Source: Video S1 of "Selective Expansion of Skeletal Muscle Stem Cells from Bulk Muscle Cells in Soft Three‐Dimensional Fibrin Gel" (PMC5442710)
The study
The authors take muscle stem cells (satellite cells) from hindlimb muscles of 4- to 8-week-old mice, culture them in soft fibrin gel (0.5 mg/ml) or on Matrigel, and test their identity, differentiation and engraftment.

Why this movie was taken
It is part of the in vitro differentiation test. Cells grown for 7 days in fibrin gel were harvested, replated on Matrigel-coated wells and switched to low-serum medium (2% horse serum), normally for 3 days, to form myotubes. The paper is not consistent on whether the starting cells were sorted satellite cells or bulk muscle cells. Single transmitted-light view, with no fluorescent marker apparent. The scale bar is labelled only "100 pixel"; no physical length, clock or frame interval is given.

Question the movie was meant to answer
Do the differentiated muscle cells show any contractile activity in culture and, if so, which cells and in what pattern?

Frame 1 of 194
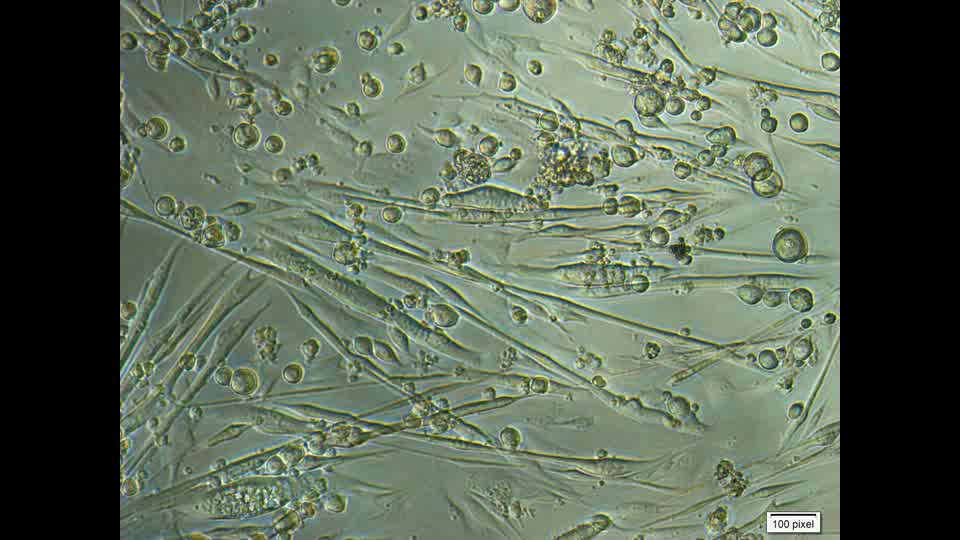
This culture has advanced well into muscle differentiation: many cells have become long, tapering myotubes, lying in loosely parallel bundles that cross where their orientations differ. Satellite-cell progeny are known to leave the cell cycle when serum is lowered, then align and fuse into multinucleate myotubes that assemble sarcomeres. Contraction normally begins when membrane depolarisation is sensed by Cav1.1, ryanodine receptors release calcium from the sarcoplasmic reticulum, and troponin lets myosin pull on actin. No nerve is present here, so any twitching would have to arise within the muscle cells themselves, probably from unstable membrane potential or spontaneous calcium release.

The myotubes vary in form. Some are slender and smooth, while others bulge into broad, granular or vacuole-filled segments, perhaps where nuclei cluster or where the cell is stressed or locally hypercontracted. Short spindle cells between them are probably unfused myoblasts. The many rounded cells and granular clumps are probably loosely attached, dying or dead cells, common after replating and serum reduction.

Neither nuclei nor striations are clear enough here to confirm fusion or sarcomere maturity, and a single frame cannot show contraction. The coming frames test which myotubes shorten, whether they do so together or independently, and which neighbours are merely dragged along.

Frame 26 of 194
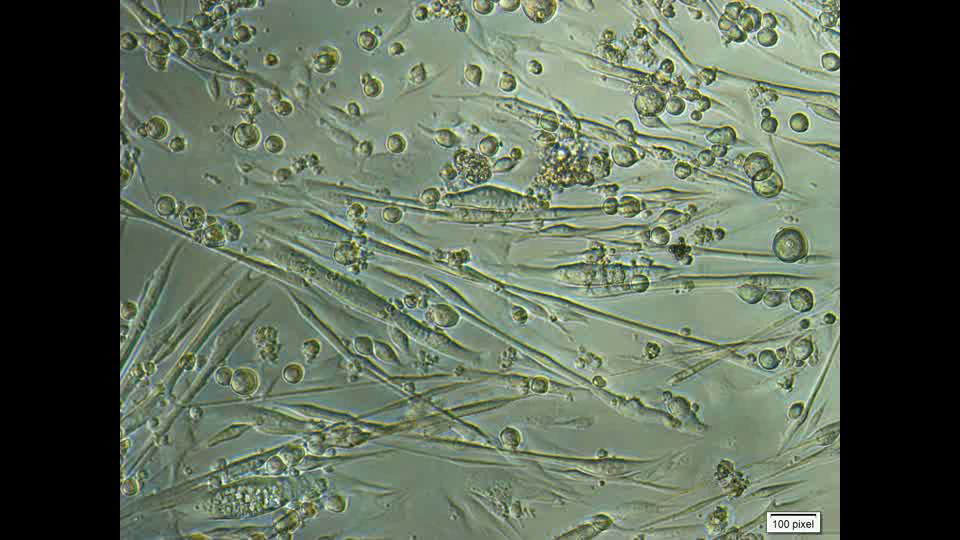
At least one myotube strand is now twitching repeatedly. Where slender myotubes cross below the broad granular fibre, it pulls weakly near frame 4, then strongly at about 12, 16, 21 and 26, and is at rest between pulls. Each time a knot of rounded cells and a small round cell farther along blur away, then return almost exactly. The spindle-shaped segment beside the knot slides toward a granular swelling on the other side of the crossing, while the strand's end beyond that swelling moves the opposite way. Ends converging like this mean the strand itself shortens, and its elastic return implies that its anchorage holds; the rounded cells are passengers. The last four pulls come four to five frame steps apart, which suggests loose pacing, probably by spontaneous depolarisation or calcium release, with SERCA clearing calcium in between.

Other myotubes twitch less obviously, on their own schedules: an oblique parallel bundle beyond the swelling (about 4 and 19) and a slender myotube along the edge of the coarsely banded fibre (about 9 and 24). The broad granular fibre stays still. The culture therefore holds several separately triggered contractile cells, and stage drift explains none of this.

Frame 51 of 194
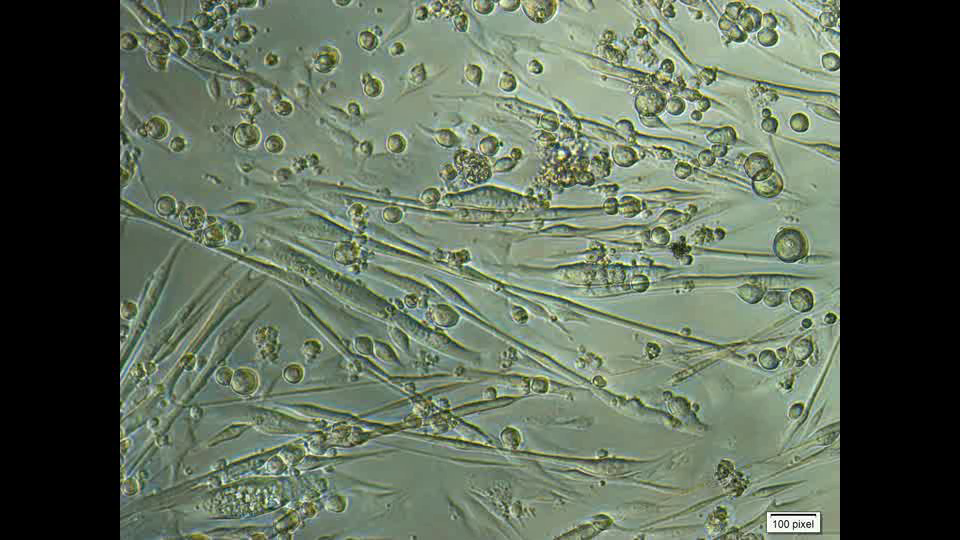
The active strand keeps firing, then falls quiet. It pulls strongly at about frames 32 and 37, more weakly near 41 and 46, and rests from 47 to the current frame, with the knot and the small round cell sharp and in place. After the pull at 37 the knot is caught partly recovered, so relaxation can be slow enough to be seen in passing. The weaker pulls may reflect less calcium released from incompletely refilled stores, or brief twitches that each image only partly captures. Return to nearly the same position argues against migration or detachment, and implies that cross-bridges release and that adhesions and elastic proteins such as titin restore length.

The oblique parallel bundle contracts at about 40, 46 and 50, twice when the active strand is at rest. The slender myotube along the banded fibre draws in from both sides at about 35 and 41. Excitation therefore arises separately in several cells, as expected if each fused myotube has its own membrane and trigger, although the shared twitch at 46 leaves room for occasional coincidence or coupling. The broad granular fibre does not move.

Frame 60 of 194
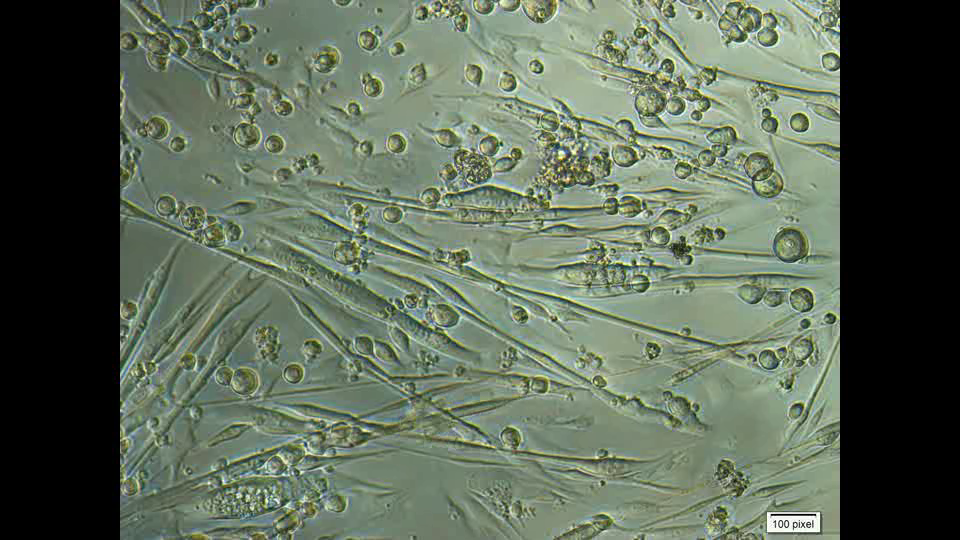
The active strand ends a ten-frame rest and twitches twice, at about frame 57 and again in the current frame. Its knot of rounded passengers is sharp between the two, so the strand relaxes fully within three frame steps rather than holding a fused contraction. Cytosolic calcium therefore probably falls between triggers, through SERCA reuptake. The pull at 57 is partial and the present one strong, so force varies from twitch to twitch. No clock is available, so the rate in seconds stays unknown.

The current twitch narrows down the source. With the knot smeared, the diagonal myotube at the crossing stays crisp and in place, whereas the spindle-shaped segment and the granular swelling both shift along the line of the strand that joins them. That strand is the likely force generator.

The oblique parallel bundle beyond the swelling twitches in the same two frames, although earlier it fired while this strand rested; chance overlap or a loose mechanical or electrical link could explain it. The myotube beside the banded fibre twitches separately near 55. The broad granular fibre remains still.

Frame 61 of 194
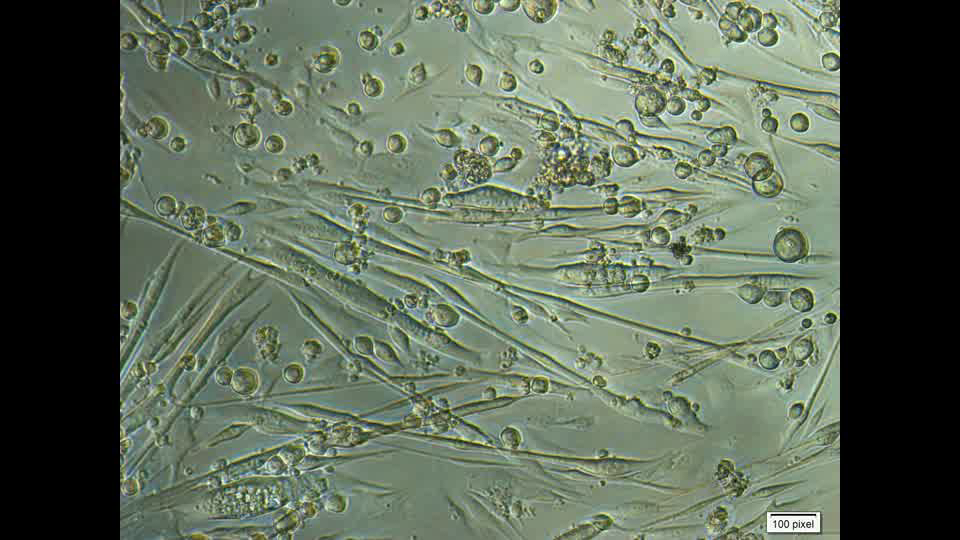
The active strand goes from contracted to relaxed within a single frame step. Its knot of rounded passengers, smeared last time, is sharp again at the crossing, and the small round cell is back beside the spindle-shaped segment. No intermediate position is caught here, so this recoil is quick relative to the frame step. It fits a brief twitch rather than a contracture: calcium probably falls as SERCA pumps it back, cross-bridges detach, and the stretched strand and its attachments spring back. Without a known frame interval, the relaxation time cannot be given.

The spindle-shaped segment slides back with the passengers and the granular swelling shifts back more slightly in the same direction, while the diagonal myotube keeps its place. Both moving parts lie on one strand, which supports it as the force generator rather than a bystander carrying loose cells.

The oblique bundle also relaxes in this step. The slender myotube along the banded fibre, by contrast, shifts slightly now, so it is contracting as the others let go. The broad granular fibre shows no movement.

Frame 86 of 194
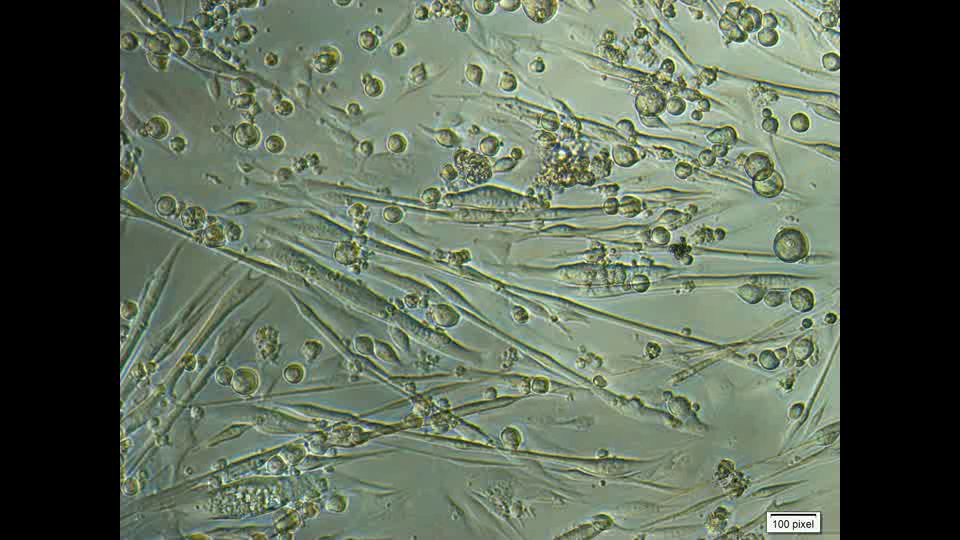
The active strand fires about five more discrete twitches, at about frames 65, 69, 72, 79 and 81, then settles at rest. Its knot of rounded passengers is a haze at each of these moments and is sharp between every pair, so this is a run of separate twitches and not one long contraction. Calcium must therefore be released and cleared each time, probably by SERCA. The gaps range from two to seven frame steps, so firing is quick but uneven, and the pull at 79 is only partial.

The slender myotube that passes just under the knot now contracts as well, along a stretch well beyond the crossing, in four of these five twitches (65, 69, 79 and 81) but not at 72. It may be partly coupled to the active strand, electrically or by being tugged where they cross. The oblique bundle fires at 69 and, with the active strand at rest, at 84; the myotube beside the banded fibre shortens at about 71 and 79. The diagonal myotube stays crisp and the broad granular fibre remains still, so movement is shared among some cells but not passed on to all.

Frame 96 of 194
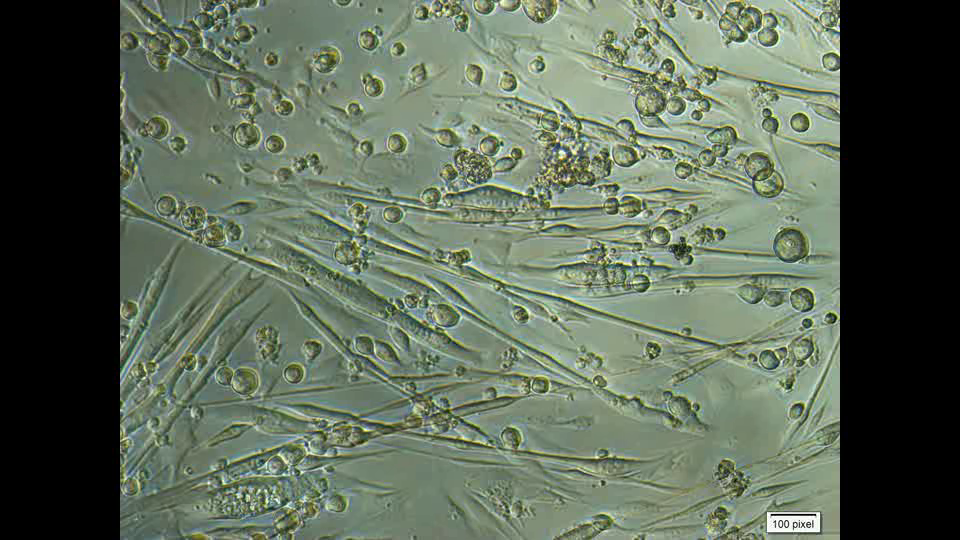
The active strand fires two weak twitches, at about frames 87 and 92, and rests otherwise. In both, the knot of rounded passengers dims and smears without disappearing, and the spindle-shaped segment slides only about half to two-thirds as far as in the strongest pulls. Each rise and recoil fits within about three frame steps, which supports a single short calcium transient, probably cleared by SERCA. The smaller shifts may mean less calcium released or fewer cross-bridges engaged, though a very brief twitch only partly captured in an image would look the same.

The two twitches are five frame steps apart, like several earlier ones, so there is no real pause here, only weaker firing that is easy to overlook. The oblique bundle and the myotube passing under the knot are now quiet, so the active strand can fire without them. The slender myotube along the banded fibre contracts separately near 89. The diagonal myotube and the broad granular fibre show no movement.

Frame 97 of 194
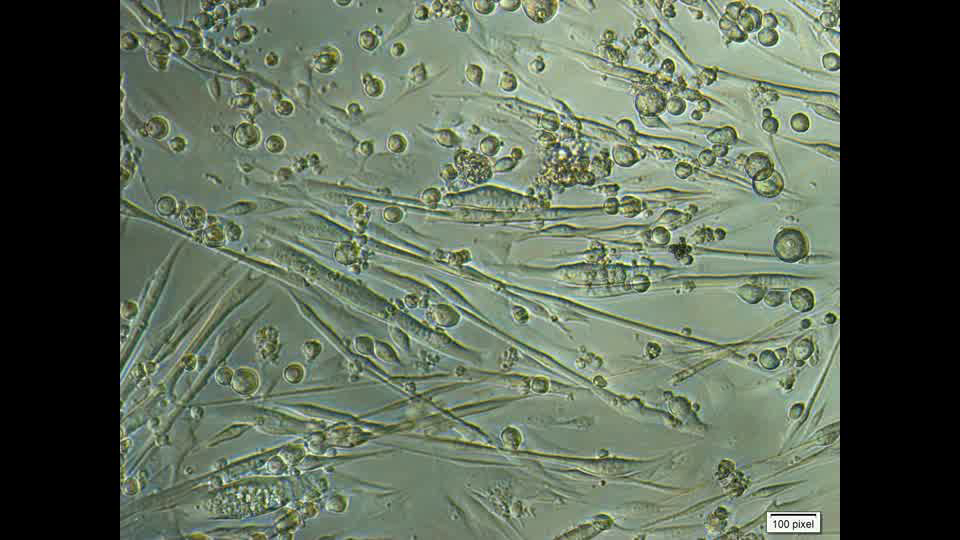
The active strand fires a strong twitch, going from rest to contracted within one frame step. Its knot of rounded passengers, sharp last time, is now only a faint haze at the crossing, and the small round cell by the spindle-shaped segment is missing. It comes five frame steps after the last weak twitch and is much stronger, so the strand can return quickly from weak to full pulls. The fast onset fits calcium released almost at once along the cell, probably after a spontaneous depolarisation crosses threshold; in cultured rat myotubes spontaneous contractions do accompany action potentials (PMC5095645).

Small round cells on the diagonal myotube just above the knot, and on the strand higher up, hold their places, so the diagonal myotube is not the source. The spindle-shaped segment slides toward the granular swelling, the swelling shifts a little the same way, and the strand beyond it moves back toward them. The strand is therefore shortening. The broad granular fibre and the oblique bundle stay still, so this strong pull recruits neither.

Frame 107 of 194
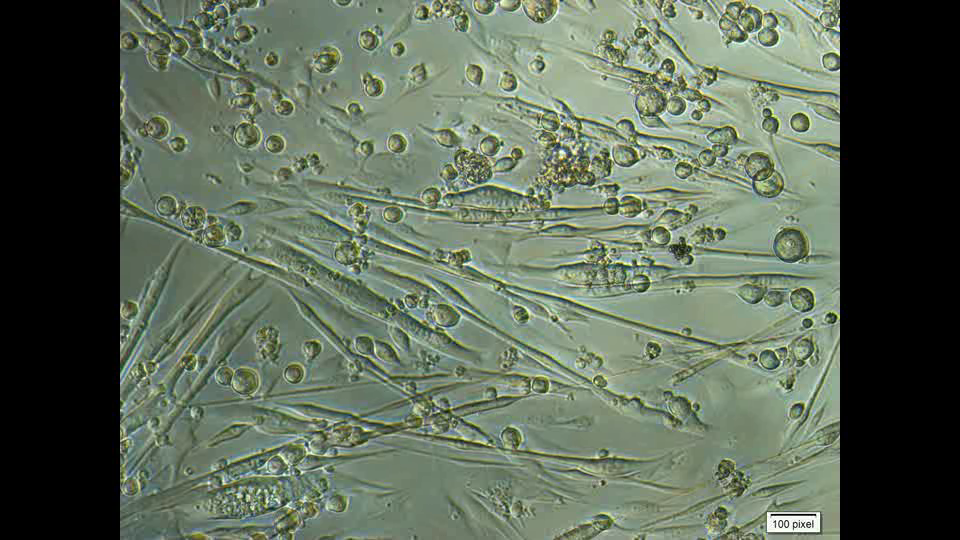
The active strand finishes the contraction seen last time, pulls strongly at about frame 102, twitches weakly near 106, and is relaxed in the current frame. Its knot of rounded passengers and the small round cell by the spindle-shaped segment vanish together at 102 and are back two frame steps later; at 106 they only dim and shift. Each pull is short, which favours discrete twitches, with calcium released and then cleared, probably by SERCA, before the next trigger. Gaps of five and four frame steps resemble those seen before, so firing within this spell is loosely paced, while its strength varies.

Both passengers again leave and return together, so one contractile source explains them. The slender myotube passing under the knot moves in step at 102 and slightly at 106, along a stretch far beyond the crossing, which again suggests partial coupling to the active strand. A strand next to the vacuolated fibre also flexes at 102. The diagonal myotube, the broad granular fibre and the oblique bundle hold their positions, so the firing is shared by some neighbours but not by others.

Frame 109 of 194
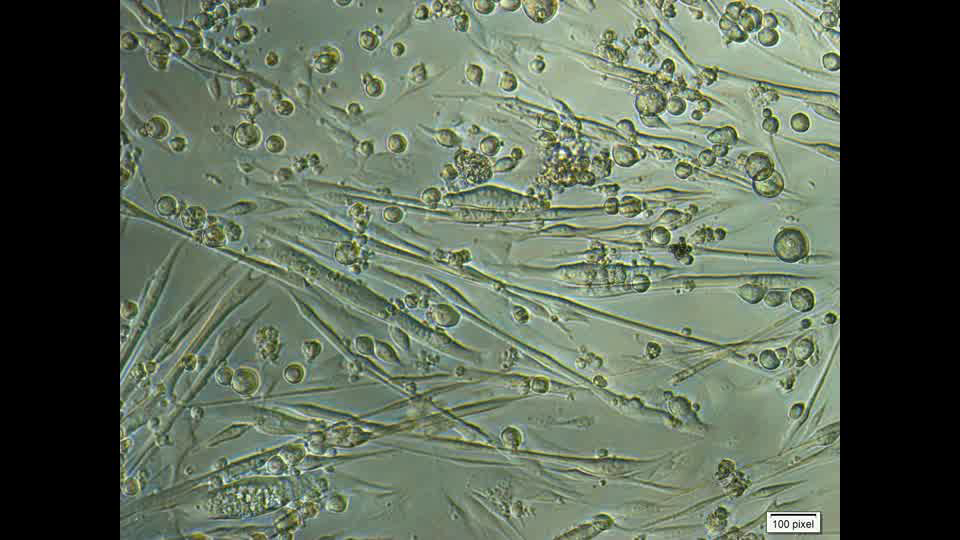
The active strand fires strongly again. Its knot of rounded passengers, sharp at the crossing two frame steps ago, is now only a faint haze, and the small round cell above the spindle-shaped segment has vanished with it. This is three frame steps after the last weak twitch and seven after the last strong one. The membrane and calcium stores therefore recover within a few frames, and a full pull can follow soon after a weak one, so firing looks repetitive but only loosely paced.

With the passengers gone, the spindle-shaped segment is seen to continue across the diagonal myotube toward the granular swelling on the other side. That swelling sits slightly farther from the crossing during the pull, drawn along in the same direction as the spindle segment. The strand is therefore being pulled toward a shortening region at or beyond the swelling. The small cell on the diagonal myotube just above the knot stays put, and the oblique bundle and broad granular fibre remain still, while the slender myotube under the knot shifts modestly with the pull.

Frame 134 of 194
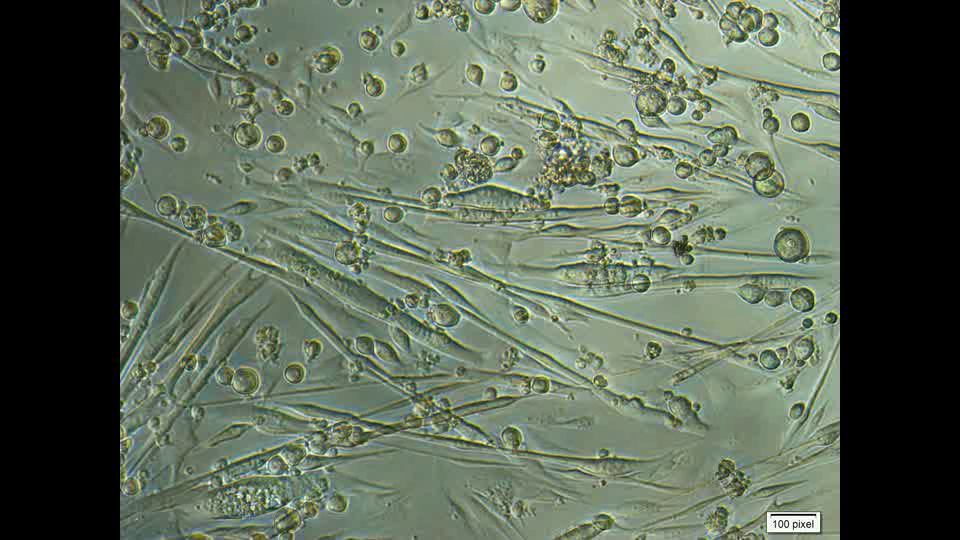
The active strand relaxes, fires once strongly and twice weakly, then falls quiet. It pulls fully at about frame 117 and about half as far at 120 and 122, with the knot of rounded passengers sharp between them, and is then at rest in every frame up to the current one. Shrinking twitches before a pause may mean that calcium stores run down or that the membrane drifts away from threshold, but neither is measured here. The faithful return of the passengers shows that the strand's anchorage survives repeated loading.

Now relaxed, the granular swelling has moved back slightly toward the crossing, as expected if the pull had drawn it away.

Other cells are far from quiet. The oblique bundle, silent or only weakly active for most of the time since 84, contracts at about 125, 130 and 132, just as the active strand rests. The slender myotube under the knot fires at 111 and 130 without it, which shows that it has its own trigger as well as any coupling. The myotube beside the banded fibre shortens near 132. The broad granular fibre stays still.

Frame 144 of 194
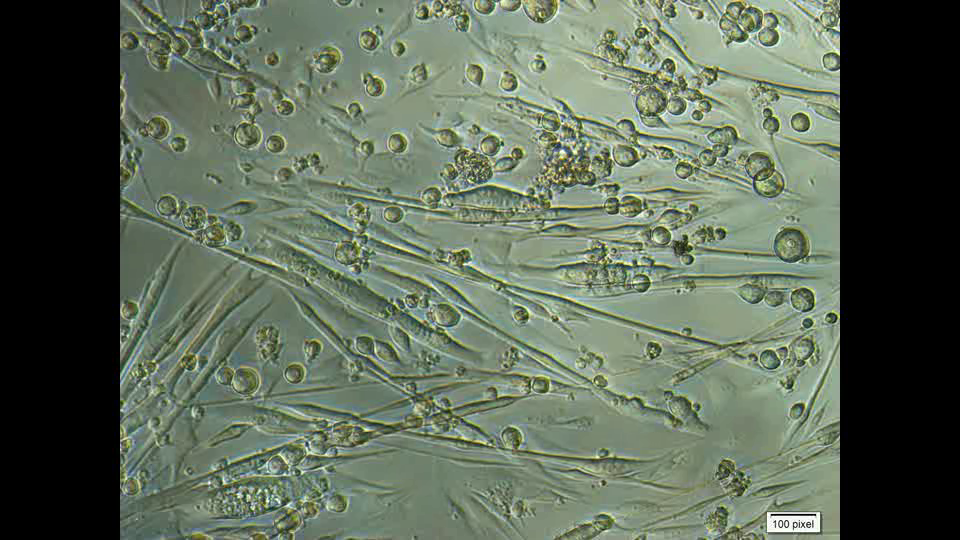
The active strand stays relaxed throughout, extending its rest to 22 frame steps, its longest so far. Its knot of rounded passengers remains at the crossing and the small round cell by the spindle-shaped segment keeps its place. This quiet far outlasts the gaps of two to eight steps within active spells, which weakens any simple pacemaker rhythm and favours clusters of firing separated by rests. The membrane is probably below threshold or the calcium stores are not primed for release, though fatigue or failing excitability could look the same until it fires again. The passengers still sit at their usual place, so the cell has not locked into contracture or torn loose.

The culture as a whole is not at rest. At about 136 the oblique bundle and the slender myotube under the knot contract together; the knot trembles slightly, while the active strand itself barely shifts. The myotube beside the banded fibre twitches weakly near 139. Silence in the active strand is thus its own state, not a change in the medium that stopped every cell. The broad granular fibre stays still.

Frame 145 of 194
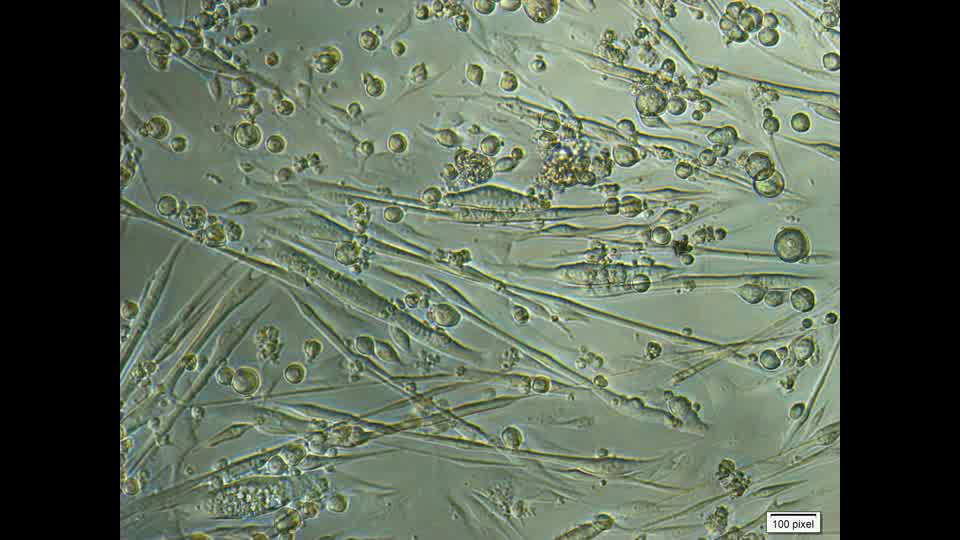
The active strand fires again after its longest rest, going from relaxed to contracted in one frame step. The quiet spell was therefore reversible: permanently lost excitability no longer explains it well, and the membrane had more likely stayed below threshold or the calcium stores were recovering. This first pull is weaker than the earlier full ones. The knot of rounded passengers is smeared but still partly recognisable at the crossing, the small round cell dims, and the spindle-shaped segment slides only about two-thirds as far as in a strong twitch. A long rest therefore does not by itself give a maximal twitch, which counts somewhat against simple store refilling as the only control, though a brief twitch partly captured in the image would look similar.

The passengers and the segments on both sides of the crossing move together along one strand, which supports it as the force generator. The slender myotube under the knot contracts in the same frame, again suggesting a link between the two. The diagonal myotube with its small attached cell, the broad granular fibre and the oblique bundle stay put.

